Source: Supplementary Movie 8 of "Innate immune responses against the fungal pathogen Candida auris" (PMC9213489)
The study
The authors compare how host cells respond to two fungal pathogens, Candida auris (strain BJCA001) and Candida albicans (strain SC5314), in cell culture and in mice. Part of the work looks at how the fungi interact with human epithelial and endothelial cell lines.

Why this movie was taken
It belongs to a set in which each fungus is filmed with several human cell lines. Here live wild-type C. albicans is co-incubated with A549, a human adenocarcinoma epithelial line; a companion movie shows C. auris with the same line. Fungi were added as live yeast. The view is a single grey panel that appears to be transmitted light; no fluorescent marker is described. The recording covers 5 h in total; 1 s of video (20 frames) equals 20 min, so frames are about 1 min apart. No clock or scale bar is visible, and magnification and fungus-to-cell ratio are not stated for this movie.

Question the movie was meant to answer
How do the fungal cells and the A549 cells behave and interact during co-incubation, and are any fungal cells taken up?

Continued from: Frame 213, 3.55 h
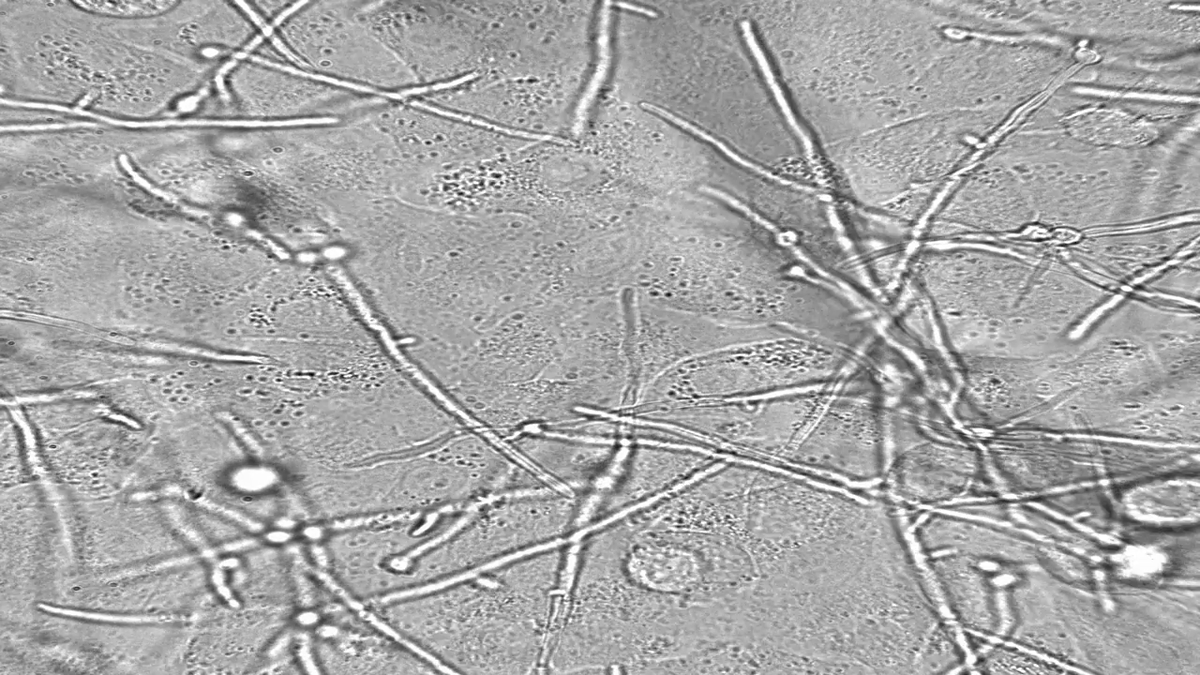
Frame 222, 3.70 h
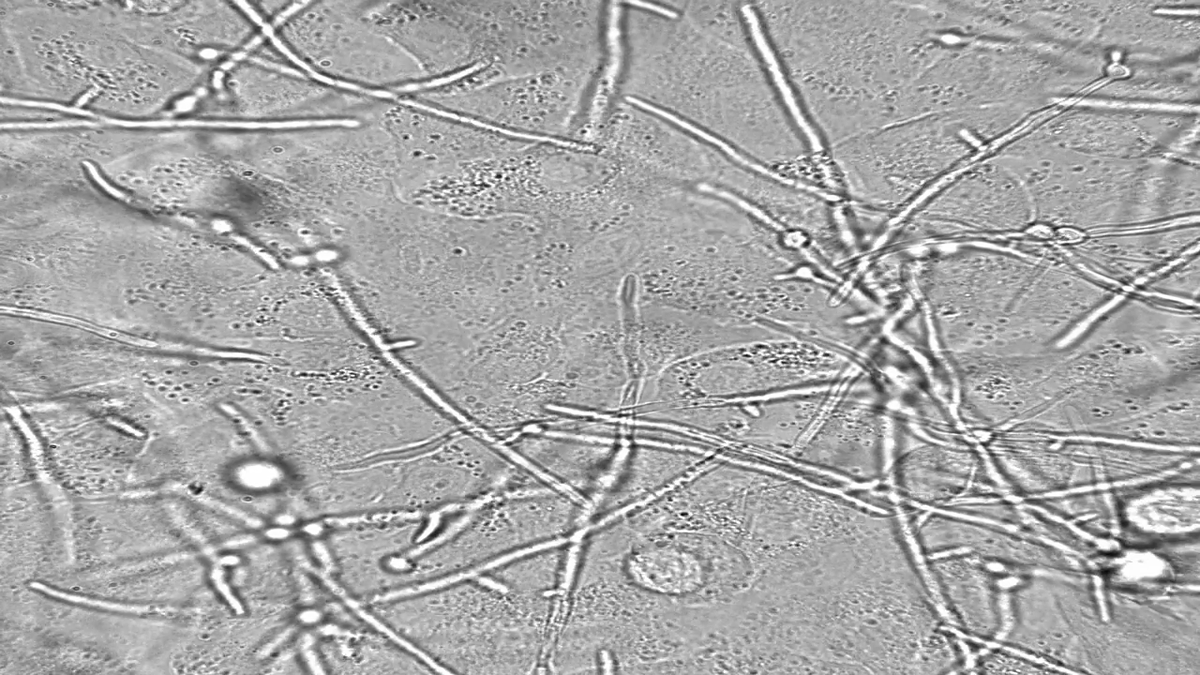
A549 cells are still dividing under the growing mesh. At the top edge, the rounded cell with the smooth rim indents at about 3.58 h and cleaves into two blebbing lobes by 3.65 h, the same sequence as the early divisions, although only part of it lies in view. The upper-right oval flattens and loses its rim by about 3.66 h, which fits a daughter respreading as well as breakdown. The right-edge rounded cell is bright again from 3.56 h, so its greying was only the passing shadow. The lower-middle sister is unchanged, an intact-looking granular sphere beside her spread twin.

*C. albicans* keeps extending its hyphae apically while the network loads them mechanically. The horizontal filament at upper left advances by roughly a hyphal width, and the left-of-centre tip creeps forward while its mother yeast slips slightly back. Around the star, several shafts jump into new positions before 3.58 h and then mostly hold, suggesting release of a bent hypha.

Near the centre, a pale hyphal segment lengthens slightly across a host cell. Its weak contrast could mean it lies within or beneath that cell, but height differences would look similar. No yeast is visibly engulfed.

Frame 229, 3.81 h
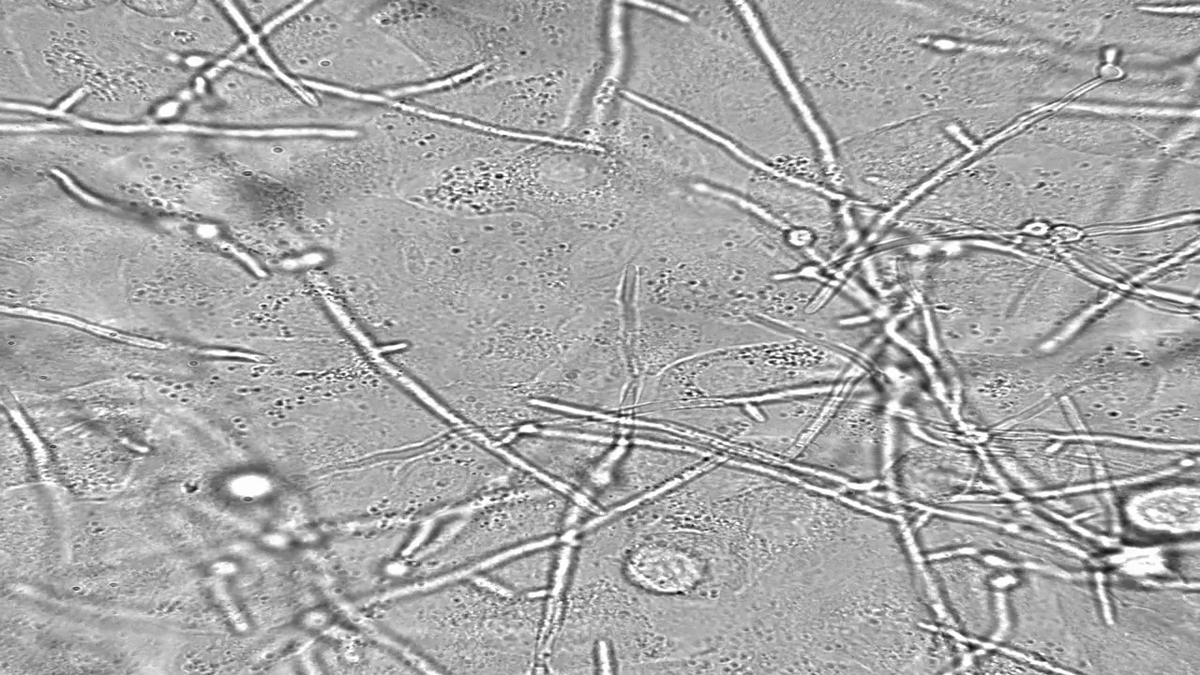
*C. albicans* growth is still rearranging the mesh mechanically, lifting or tilting one poorly anchored part of it. The lower-left cluster and its attached sphere shift together at about 3.73 h; their hyphae blur and stay blurred, while granules in nearby A549 cells remain sharp. That argues against a whole-field focus change and supports tethering between sphere and fungus. Left of centre, the long hypha's tip advances slightly as its mother yeast slips backward, along with the neighbouring yeast and filament, consistent with apical growth pushing against resistance. At upper left, a crossing hypha swings free of the long filament it met, showing that the contact was not fusion. Some lower side branches lengthen a little.

The top-edge A549 daughters stop blebbing and grow paler, as expected of cells starting to respread. The upper-right cell is now a flat, granular area with a faint margin beneath the hyphae, so it has flattened rather than left an obvious gap. The lower-middle sister remains a compact, crisp-edged sphere, with no respreading and no sign of membrane failure. Other host cells still look spread, and no yeast uptake is evident.

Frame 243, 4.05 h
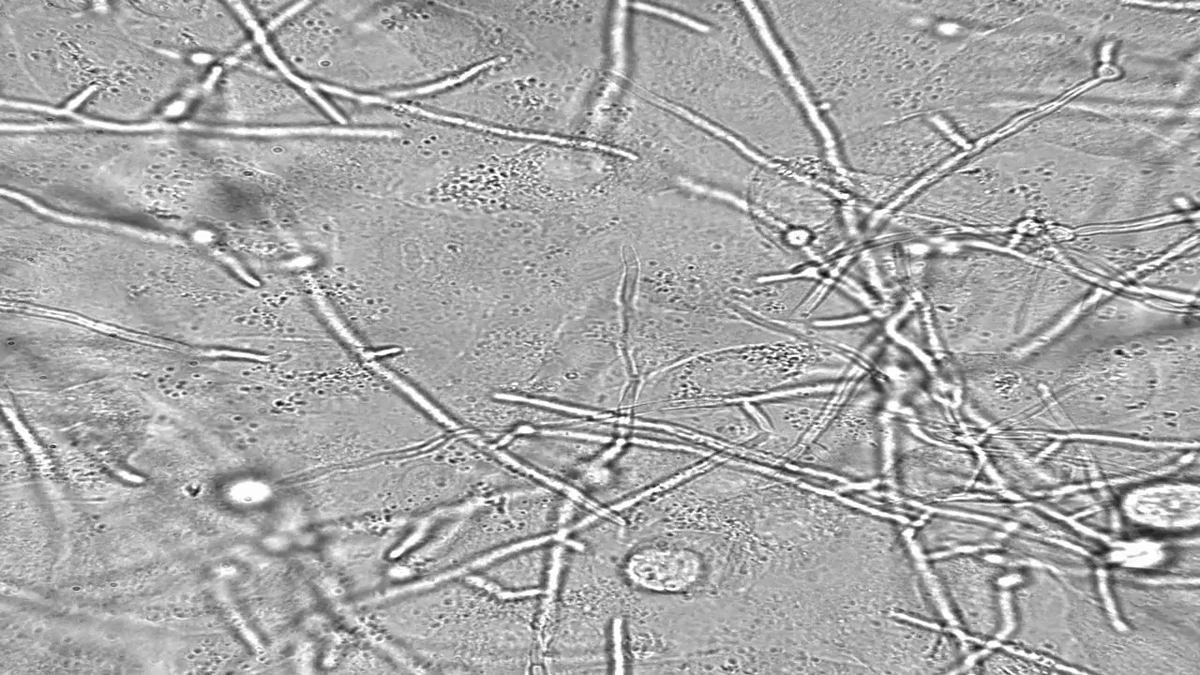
*C. albicans* keeps extending at its tips. Several hyphae gain roughly a yeast width or more in 14 minutes, including the horizontal and crossing filaments at upper left, while some side branches lengthen, notably one left of the star. On the long left-of-centre hypha, the mother yeast and side branch slip backward together as the tip moves forward. The older shaft is therefore sliding as a unit, which supports apical growth against resistance.

Near the left edge, the outer arm of a two-armed yeast creeps until about 3.96 h, then swings outward and straightens within minutes. Its mother yeast barely moves, so a bent, tilted hypha has probably been released.

A new hyphal outline, so pale that it barely stands out from the cytoplasm, appears from about 3.95 h inside the margin of the spread A549 daughter beside the lower-middle sphere. Such low contrast suggests it lies beneath or within that cell. The pale central hypha also advances steadily across its host cell; whether it runs over, under or inside remains unclear. The sphere itself stays compact and unchanged. Surrounding cells remain spread, with no evident yeast uptake.

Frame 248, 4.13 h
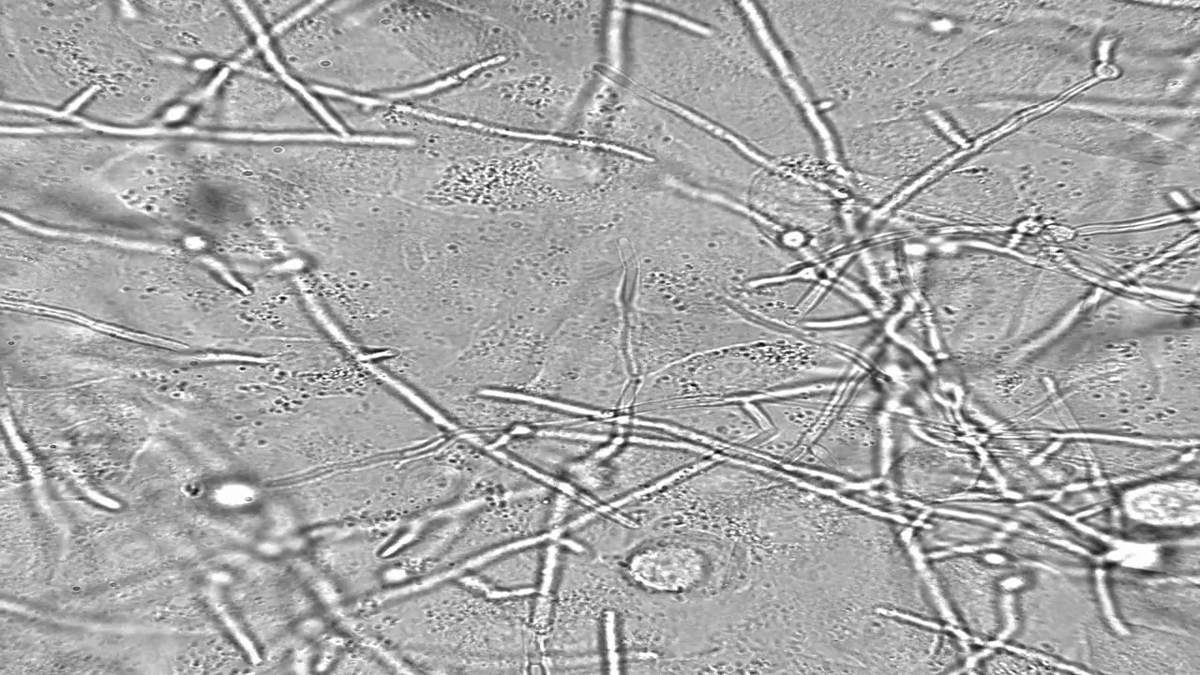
*C. albicans* is still growing at its hyphal tips, with growth and sliding together reshaping the mesh. In about five minutes, both advancing filaments at upper left gain roughly half to one yeast width. The long left-of-centre hypha's tip moves forward while its mother yeast slips backward. The neighbouring two-armed yeast drifts the same way, carrying its short arm along, so these mother cells are still weakly held. Near the left edge, the blunt-ended hypha shifts bodily down and outward in small, steady steps, fitting displacement by growth elsewhere in the tangle rather than sudden release.

Beside the star, a side branch gains a hooked end, either growth in a new direction or a bent tip coming into view. The pale central hypha advances only slightly across its host cell, and the fainter one inside the outline of the spread lower-middle daughter persists.

The rounded lower-middle sister remains a compact granular sphere that neither spreads nor breaks down. The surrounding cells keep their spread, granule-rich appearance, showing no lysis and no evident yeast uptake.

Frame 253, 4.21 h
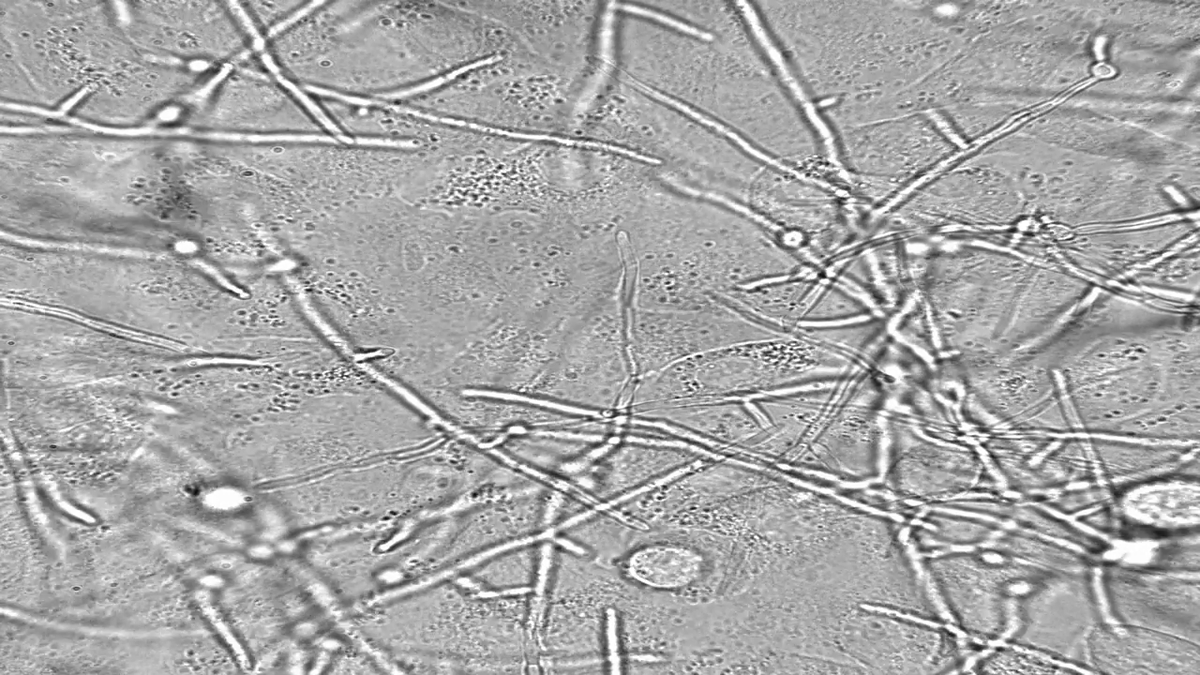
*C. albicans* is still extending apically while its mesh slides, at about the same slow pace as before. A horizontal filament near the centre advances steadily by roughly half a yeast width or more, and one at lower right advances similarly. The long left-of-centre hypha again moves forward at its tip as its mother yeast slips back, and the two-armed yeast and left-edge hypha drift outward, so the fungus remains weakly anchored there. Right of the star, a faint hypha becomes sharp, more likely settling into focus than thickening. The side branch's hooked end is no longer visible, so the earlier hook was probably a bent or overlapping tip rather than new growth.

Beside the two-armed yeast, host granules gather beneath a dark blurred patch that drifts toward them. Cytoplasmic movement or pressure from an overlying object could explain this.

The rounded lower-middle sister stays compact with a crisp rim. In her spread twin, the very pale hypha now runs most of the way to the host margin. Above the star and at the lower-right edge, curved host margins have become distinct, so two more A549 cells may be drawing in. The pale central hypha advances only slightly, and no lysis or uptake is evident.

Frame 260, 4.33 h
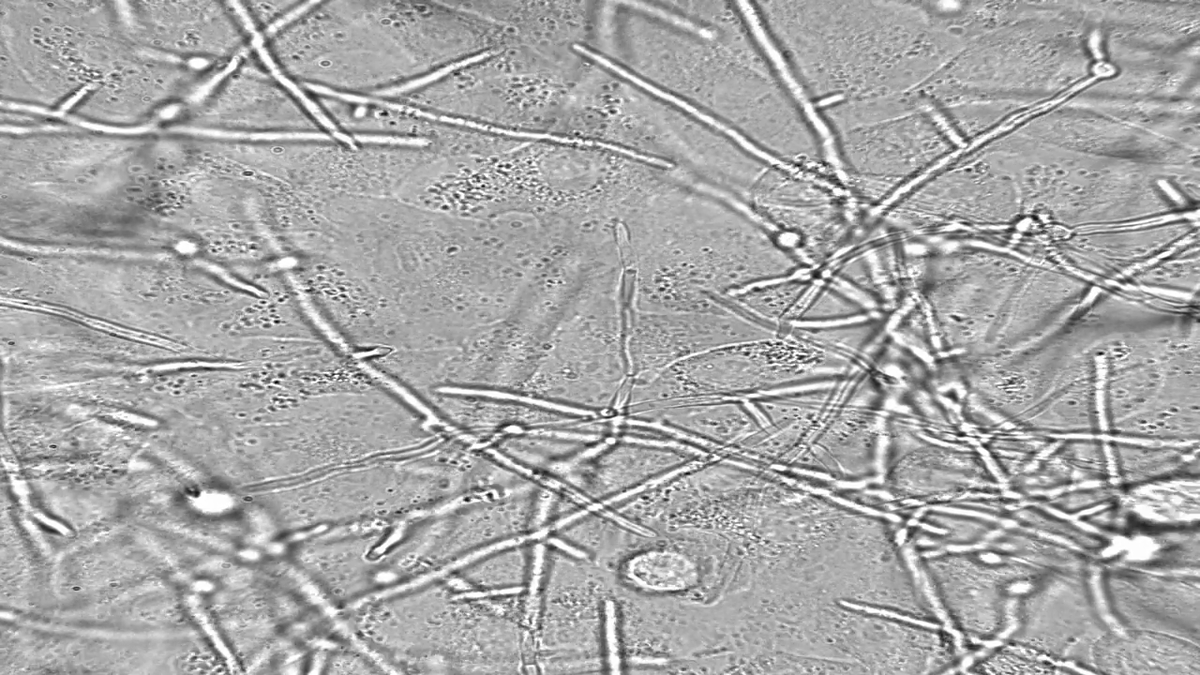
*C. albicans* keeps extending at its tips while the mesh releases stored bending. The horizontal filament near the centre advances by about a yeast width in seven minutes, and those at upper left and lower right by somewhat less. The two-armed yeast now stays put as its short arm lengthens, so this is growth rather than the drift seen earlier. The hypha reaching up and left from the star, by contrast, appears longer and sharp between 4.25 and 4.28 h, too suddenly for growth; the upright hypha crossing it blurs away, which suggests a shared tangle slipped or lifted. A lower-right hypha also swings upright in steps.

In that same step the pale central hypha becomes sharper up to a blunt boundary, with only a thin, faint tip beyond. The boundary could mark a septum, a height change or passage beneath or into the host cell; invasion is unproven there.

The very pale hypha in the spread lower-middle daughter has reached that cell's edge, where the host margin brightens at its tip. At the lower-right edge, an A549 cell rounds into a smooth-margined granular body, as mitotic cells did earlier. The lower-middle sphere is unchanged, and no yeast uptake is evident.

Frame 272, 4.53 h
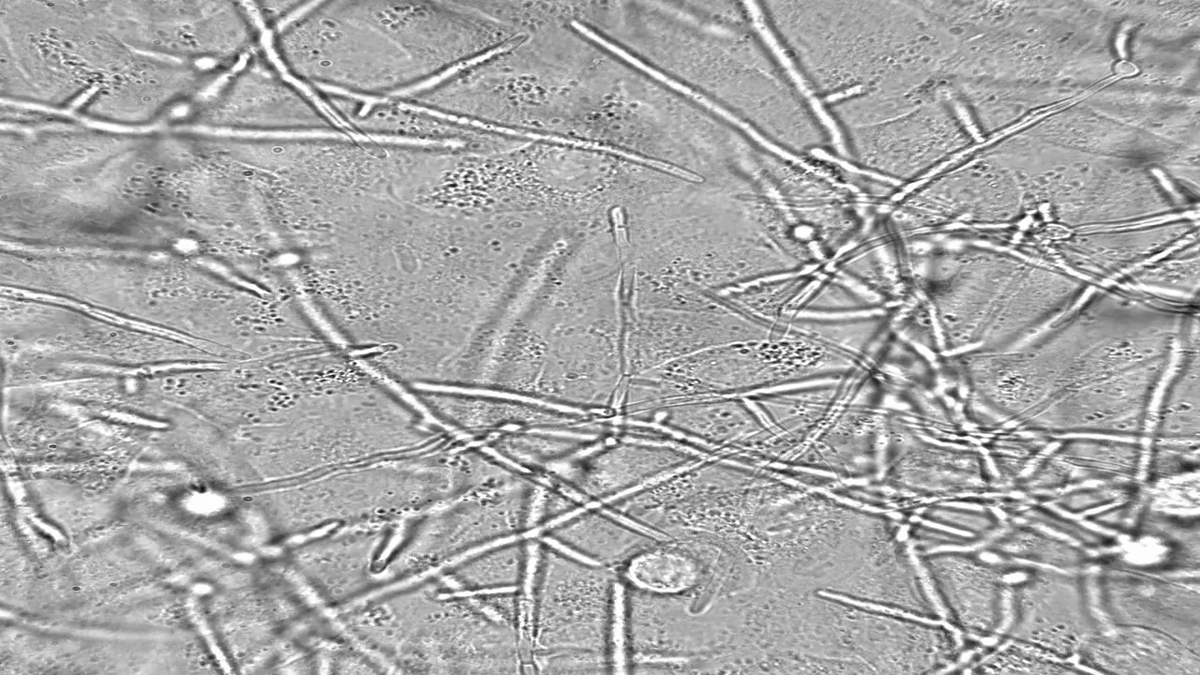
*C. albicans* keeps growing apically, and growth is now visibly moving weakly held material, including a host margin. The very pale hypha in the spread lower-middle A549 daughter pushes that cell's edge outward into a blunt finger from about 4.35 h, and a bright rim of host margin stays wrapped round the tip. A hypha on top of the cell would simply cross the edge, so this one probably lies within or beneath the host cell; transmitted light cannot say which.

Several upper-left and central tips advance about a yeast width or more in 12 minutes. At lower right, the upright hypha lengthens while sweeping outward in small, steady steps, and the granular sphere beside its base shifts the same way, which fits tethering and pushing by the tangle. A filament above the star and the paler upper-right mother yeast change abruptly at about 4.50 h, more like swinging or tilting.

The pale central hypha's thin tip becomes blunt and refractile as the sharp boundary behind it softens, so height explains that boundary better than a septum and its case for invasion weakens. A lower hypha grows up to the rounded lower-middle sister without displacing her. She stays compact, and no yeast uptake is evident.

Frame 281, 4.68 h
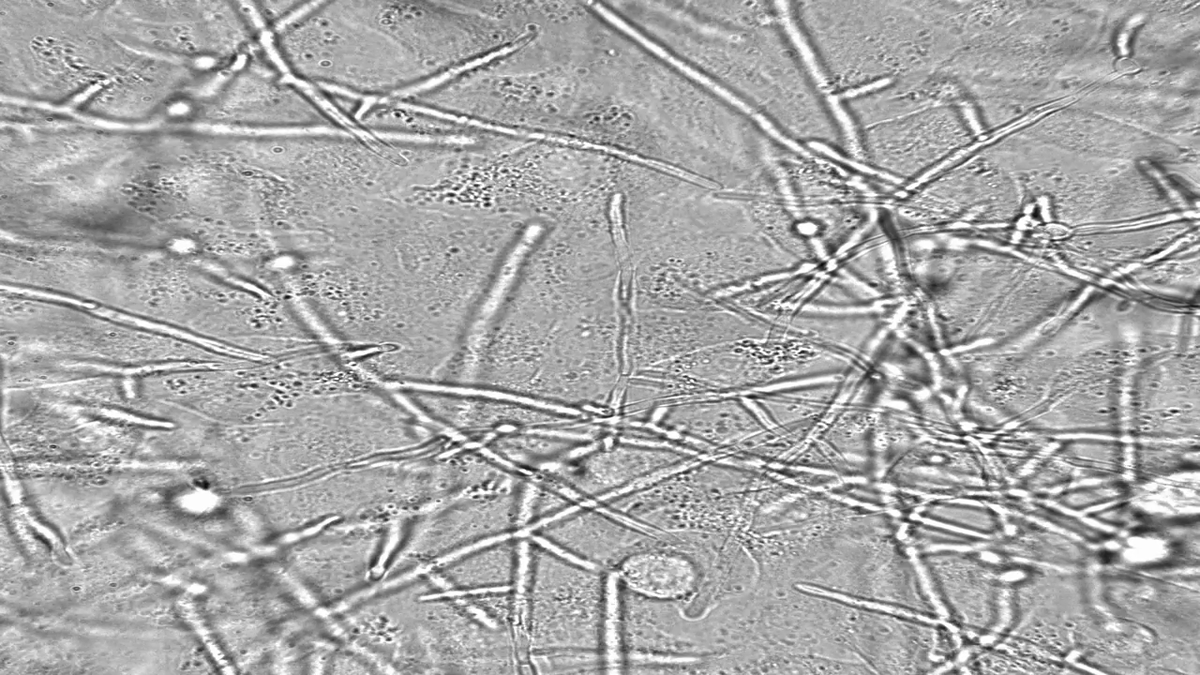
*C. albicans* keeps extending at its tips, with no sign of slowing in the main filaments over these nine minutes. The horizontal filaments near the centre and at lower right each gain roughly a yeast width, a left-side hypha gains more, and the upper-left tips advance less. The long left-of-centre shaft slides back slightly with its mother yeast. The upright lower-right hypha stays fairly steady until 4.65 h, then swings back toward the star and its far end blurs within about two minutes; its earlier outward sweep therefore stored bending in a poorly anchored shaft.

The finger at the edge of the spread lower-middle A549 daughter lengthens a little more, with its bright margin still wrapped round the hyphal tip, so the tip keeps deforming the cell rather than breaking through visibly. The pale central hypha advances slightly and its tip contrast evens out, so height remains a better explanation there than entry.

At the lower-right edge, the rounded A549 cell changes between about 4.53 and 4.65 h: its far margin sweeps inward, leaving a smaller lobe with a pale body beside it. Cleavage is likely, though the frame edge hides part of it. The lower-middle sphere shows no spreading or breakdown, and no yeast uptake is evident.

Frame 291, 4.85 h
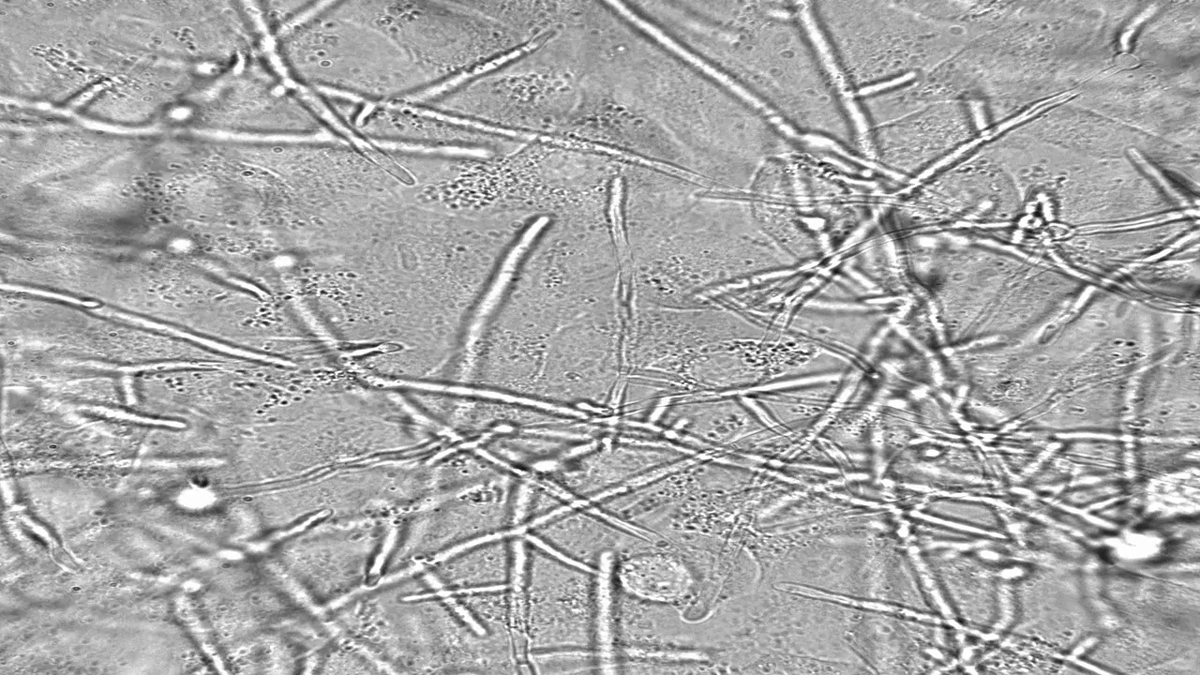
*C. albicans* is still extending apically as the recording nears its end. Over ten minutes, both upper-left filaments and the left-side hypha advance by about half to one yeast width, and a tip left of the star pushes further out across the sheet. The blurred hypha beside the pale central one sharpens along most of its length while its tip moves little, completing the earlier settling. The pale one advances slightly without fading, so entry remains unsupported there.

The finger-like tip at the edge of the spread lower-middle A549 daughter advances only slightly more, and the host margin remains draped round it. The vertical hypha that had reached the rounded sister grows past her edge; she shifts only slightly and stays compact.

Just above the star, an A549 cell whose curved margin has been visible since about 4.0 h now has a nearly closed, smooth outline enclosing granules, by about 4.80 h. Rounding, for mitosis or by retraction, fits the slow gathering and the granular contents better than sudden swelling, but injury cannot be excluded. Hyphae and a mother yeast overlap it without showing engulfment. Most of the sheet remains spread.

